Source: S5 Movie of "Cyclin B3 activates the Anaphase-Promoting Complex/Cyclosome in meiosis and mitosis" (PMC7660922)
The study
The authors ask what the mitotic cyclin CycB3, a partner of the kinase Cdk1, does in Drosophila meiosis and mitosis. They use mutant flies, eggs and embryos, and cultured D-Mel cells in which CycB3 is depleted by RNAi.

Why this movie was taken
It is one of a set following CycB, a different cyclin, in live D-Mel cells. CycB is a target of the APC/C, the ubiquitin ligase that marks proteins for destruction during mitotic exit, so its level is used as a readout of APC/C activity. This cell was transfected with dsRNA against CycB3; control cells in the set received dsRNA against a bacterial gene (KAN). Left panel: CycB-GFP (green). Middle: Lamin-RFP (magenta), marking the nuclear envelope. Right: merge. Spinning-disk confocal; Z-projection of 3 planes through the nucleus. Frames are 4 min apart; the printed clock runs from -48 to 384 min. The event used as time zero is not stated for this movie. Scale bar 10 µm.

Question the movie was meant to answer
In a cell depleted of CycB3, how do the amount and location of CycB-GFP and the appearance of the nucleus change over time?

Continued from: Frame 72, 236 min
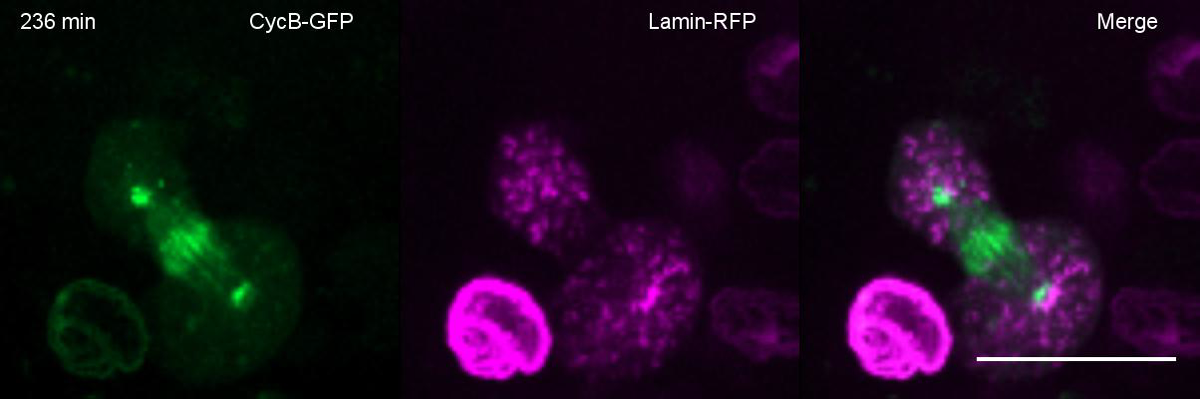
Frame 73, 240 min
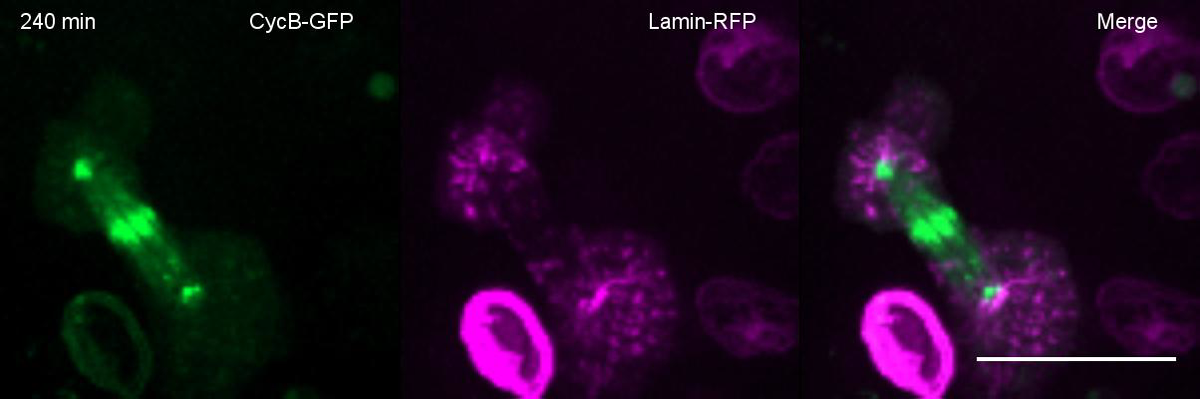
The cell stretches its spindle further and squeezes its middle into a longer neck, still without clearly destroying CycB. Its poles move from about 7 to 8 µm apart in 4 minutes, continuing the separation that began after the long arrest. A faint CycB- and lamin-containing bulge now extends beyond one pole, probably a cortical bleb, so abnormal contraction remains as plausible as anaphase B.

CycB's loose midzone streaks become two compact, brighter blocks joined to the poles by fainter fibres. The blocks lie side by side across the spindle, not one toward each pole, so they do not show separating chromosome sets. They could be bundled microtubules, as in a central spindle, or CycB-coated kinetochores compressed in the neck.

Lamin puncta become more radially arranged around the bleb-side pole, and a strand reaches outward from the other. This supports organisation along astral microtubules; no lamina encloses the chromosome region, so nuclei have not visibly reformed.

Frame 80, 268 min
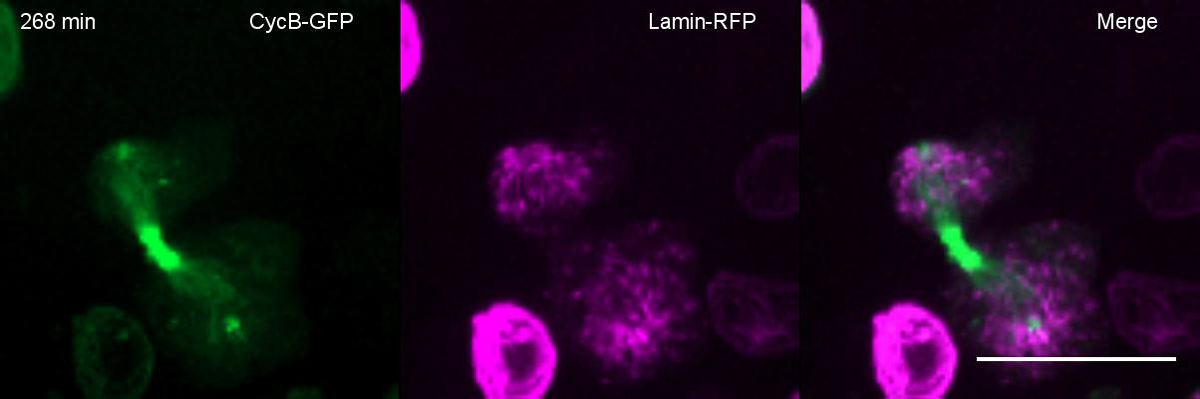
The cell pushes its spindle poles further apart and closes its cortex tightly around the spindle's middle, yet CycB is still not broadly destroyed. The poles separate from about 8 to 10.5 µm by 248 min, then stay there while the neck keeps narrowing and the spindle bends within the mobile lobes. CycB's two side-by-side midzone blocks merge by 248 min and are drawn into a narrow, lengthening bar in the neck, with fainter fibres splaying into each lobe. This now looks more like a compacted central spindle, as in late cytokinesis, but chromosomes trapped in the neck remain possible without a DNA marker.

CycB at the poles flickers, so the weaker foci at 268 min do not yet prove local destruction; the bar and the cytoplasmic pool persist.

Lamin loses most of its radial pattern and becomes a network of puncta and short strands within both lobes. Some may coat membranes, but no closed nuclear rim appears. Furrowing has thus advanced without visible nuclear reformation or wholesale CycB loss.

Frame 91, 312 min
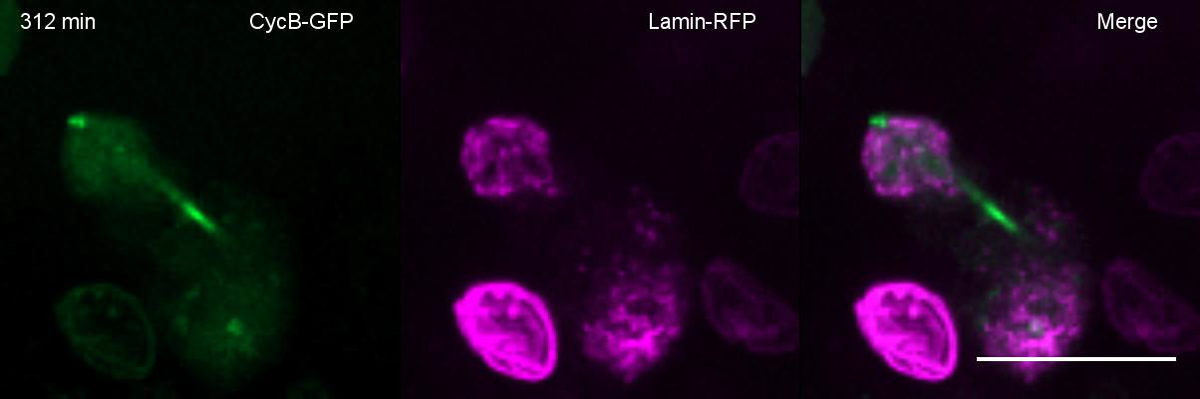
The cell draws out and thins its connecting spindle bundle while starting to gather lamin into a more nucleus-like shell on one side, with CycB still present in both lobes. The bundle's thick, beaded CycB bar narrows steadily to a single tapered thread by 312 min. The poles stay 10.5 to 11 µm apart until about 296 min, then reach about 13 µm. This fits continued compaction of a central spindle, though a stretched chromatin bridge remains possible. CycB on the bundle clearly falls, but fewer microtubules or weaker binding could explain that as well as local APC/C-driven destruction. CycB in the lobes does not fall: the smaller lobe brightens to 280 to 284 min, perhaps as it compacts, and both end the interval no lower than they began. One pole stays bright, as expected of the resistant centrosomal pool in S2 cells (PMC6706241).

In the smaller lobe, scattered lamin strands coalesce into a rounded, perforated basket by 284 to 304 min. This may be early envelope reassembly as lamin is dephosphorylated, but the basket nearly fills the lobe and could instead coat membranes under its cortex. The larger lobe keeps coarse, open lamin clumps. Mitotic exit therefore appears partial and uneven, without wholesale CycB loss.

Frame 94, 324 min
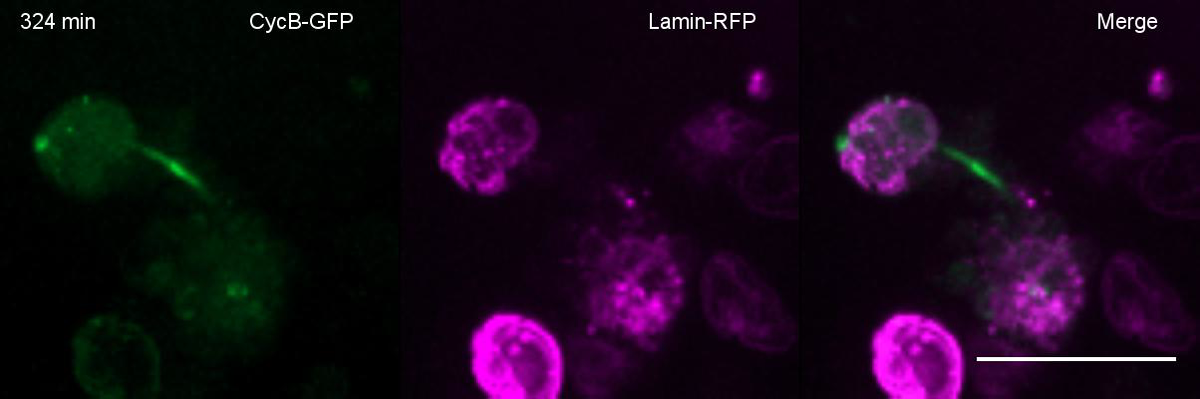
The cell has largely stopped stretching its spindle. Its poles stay about 12 to 13 µm apart, while the smaller lobe rounds up and the pole-to-pole axis kinks around a CycB-bearing connecting bundle that itself stays fairly straight. The bundle stays thin with a brighter middle, which suits a compacted midbody-like microtubule bridge, although a chromatin bridge is not excluded. Abscission is not evident.

The smaller lobe reorganises its lamin unevenly: by 320 to 324 min a thin, smooth oval lamin rim appears on the bridge side, beside coarse strands near the pole. This smoother rim strengthens the case for local envelope assembly. However, the lamin still reaches the edge of the lobe's CycB signal, and CycB is neither clearly excluded from the oval nor concentrated in it, so a sealed nucleus is unproven; lamin under the cortex remains possible. The larger lobe keeps scattered lamin puncta.

CycB eases down by roughly a seventh in both lobes over these 12 minutes, after hours without a cytoplasmic decline, which could be the start of net destruction. The focus in the smaller lobe stays bright. The one in the larger lobe weakens into a few small dots, but earlier flicker makes this poor evidence for local APC/C-driven destruction.

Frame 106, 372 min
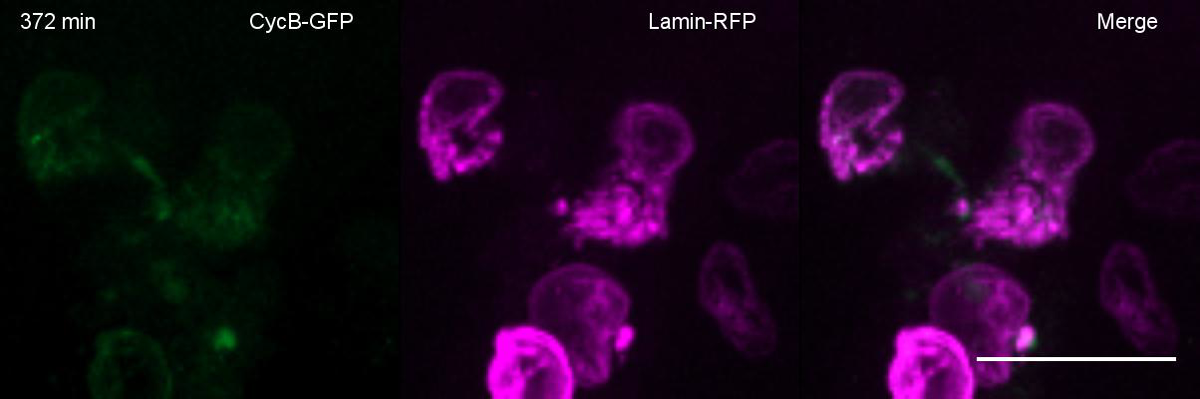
The cell now seems to be leaving mitosis slowly and abnormally: CycB finally falls while lamin reassembles in both lobes. The pole focus in the smaller lobe disappears between 324 and 332 min; in S2 cells, loss of this resistant centrosomal pool closely precedes mitotic exit (PMC6706241). CycB in the smaller lobe then halves over about 40 to 50 minutes, the larger lobe also declines, and the bridge dims and shortens after about 348 min. The KAN control loses about three-quarters of its cytoplasmic CycB in 16 minutes. Lamin sharpens meanwhile, so focus loss is unlikely to explain the decline, and bleaching alone is a poor fit because cytoplasmic CycB held level for hours beforehand. Late, slow APC/C-driven destruction fits best, with bridge microtubule loss perhaps adding to the dimming there.

As Cdk1 activity drops, lamins probably repolymerise on membranes. In the smaller lobe, the oval rim thickens and becomes part of a deeply cleft, nucleus-like shape, making my cortical-lamin alternative less likely. The larger lobe follows later: a faint curved rim at 332 min becomes a clear rounded one by 348 to 356 min, beside a dense tangle of strands. CycB falls inside the smaller shell too, without becoming concentrated in either shell, so sealing and import remain unproven.

The bridge persists, so abscission is not evident. The smooth nucleus appearing below the larger lobe probably belongs to a neighbour drifting into view.

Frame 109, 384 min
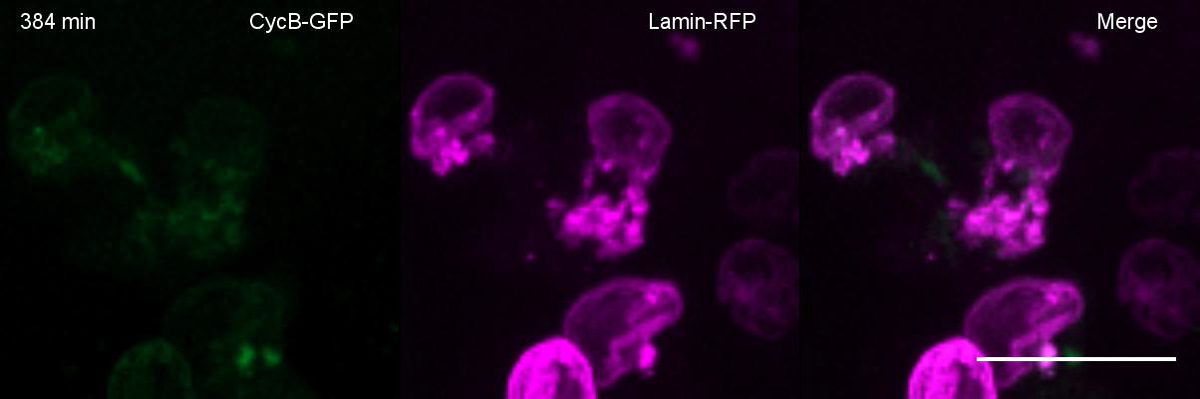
The cell ends the movie still unresolved, about 370 minutes after its lamina dispersed: it is assembling lamin around nucleus-like compartments, but the daughters have not visibly separated. Each lobe now carries two lamin structures, a smooth oval shell and coarse clumps beside it. In the smaller lobe the cleft seen at 372 min narrows into a rounded shell, so it was probably a fold or a matter of view. In the larger lobe a lamin-poor gap opens between shell and tangle by 376 min and widens, leaving only thin strands. The shells may enclose chromatin while the clumps coat surplus membrane, but DNA is unlabelled. This pairing is not itself abnormal: daughters of the KAN control in the same reporter set also form a smooth shell beside coarse lamin clumps.

Residual CycB is low. Inside the smaller shell it keeps falling, by about a third in 12 minutes, and both shells end at roughly half the level of the lamin-poor gap, where lamin bleed-through cannot explain the signal. This favours envelopes that keep CycB out, or faster loss within them, without proving sealing.

A short CycB-bearing bridge segment persists, so abscission remains unseen. Prolonged mitosis with delayed CycB loss fits weak APC/C activation without CycB3, although sustained checkpoint signalling followed by slippage is not excluded.

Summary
CycB with Cdk1 drives mitosis, and the APC/C normally ends it by marking CycB for destruction. This cell starts with CycB concentrated in a folded, lamin-lined nucleus (-48 min). By -16 min CycB gathers on compact nuclear structures, but its diffuse nuclear pool stays about twice the cytoplasmic level until the lamina breaks up (4 to 16 min) and lamin disperses. The cell stays in a prometaphase- or metaphase-like state for over three hours, with CycB on probable spindle fibres, poles and kinetochores, and in the cytoplasm, where its level is flat from about 50 min; two poles are clear by 132 to 144 min. From 224 min it constricts and its poles separate, from about 6 to 13 µm by 312 min, while CycB concentrates in a midzone bar (268 min) that thins to a bridge. Lamin clusters reversibly from 168 min and forms nucleus-like shells from about 320 min. CycB in the lobes falls gradually after about 312 min. At 384 min the CycB-bearing bridge remains.

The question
Partly answered. In this cell, CycB moves from nucleus to probable spindle and cytoplasm (-48, -12, 88 min), persists through constriction and midzone bundling (268 min), and is low only late (372 to 384 min). The nucleus folds, loses its lamina by 16 min and regains lamin shells unevenly (384 min). The KAN control cell of the set loses spindle CycB by 20 min, furrows at 24 min and has lost about three-quarters of its cytoplasmic CycB by 36 min. Here furrowing starts about 200 minutes later, and CycB in the smaller lobe takes 40 to 50 minutes to halve, as weak APC/C activity would predict. Sustained checkpoint signalling followed by slippage could look similar. Bleaching is unlikely to drive the late decline, given the long plateau before it. This is one cell against one control, without a knockdown measurement or a DNA marker, so neither cause nor chromosome separation is settled.

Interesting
1. The cell constricts and elongates its spindle (224 to 268 min) while CycB remains plentiful, whereas the control furrows after its spindle CycB has gone. Cdk1 activity may have fallen without CycB loss, or the cortex may have contracted abnormally; another CycB3-depleted cell elongates with most chromatin still mid-cell. The uncoupling is clear; its cause is not. A Cdk1 activity sensor with histone and myosin markers would separate these.

2. CycB concentrates in a bright midzone bar and survives on the bridge to 384 min. In S2 cells CycB is normally faint on the midzone and midbody, and becomes more visible there when Cdk1 is inhibited before CycB is destroyed (PMC6706241). The bar could therefore mean low Cdk1 activity with CycB left over, though CycB on trapped chromatin is not excluded. Whether the midzone protects CycB is a guess. Tubulin, Feo (a midzone protein) and DNA markers would identify the structure, and photoconvertible CycB would compare turnover there and in cytoplasm.

3. Lamin goes from uniform to punctate, with a cluster at one pole, while CycB is high (168 to 200 min), before any constriction. Local dephosphorylation or membrane clustering could explain this. The later smooth shell plus coarse clumps in each lobe (384 min) also appears in the control's daughters, so it is probably ordinary for these cells. I am confident of the pattern, not the mechanism. Membrane and nuclear-import markers, plus PP2A-Tws (phosphatase) depletion, would test it.

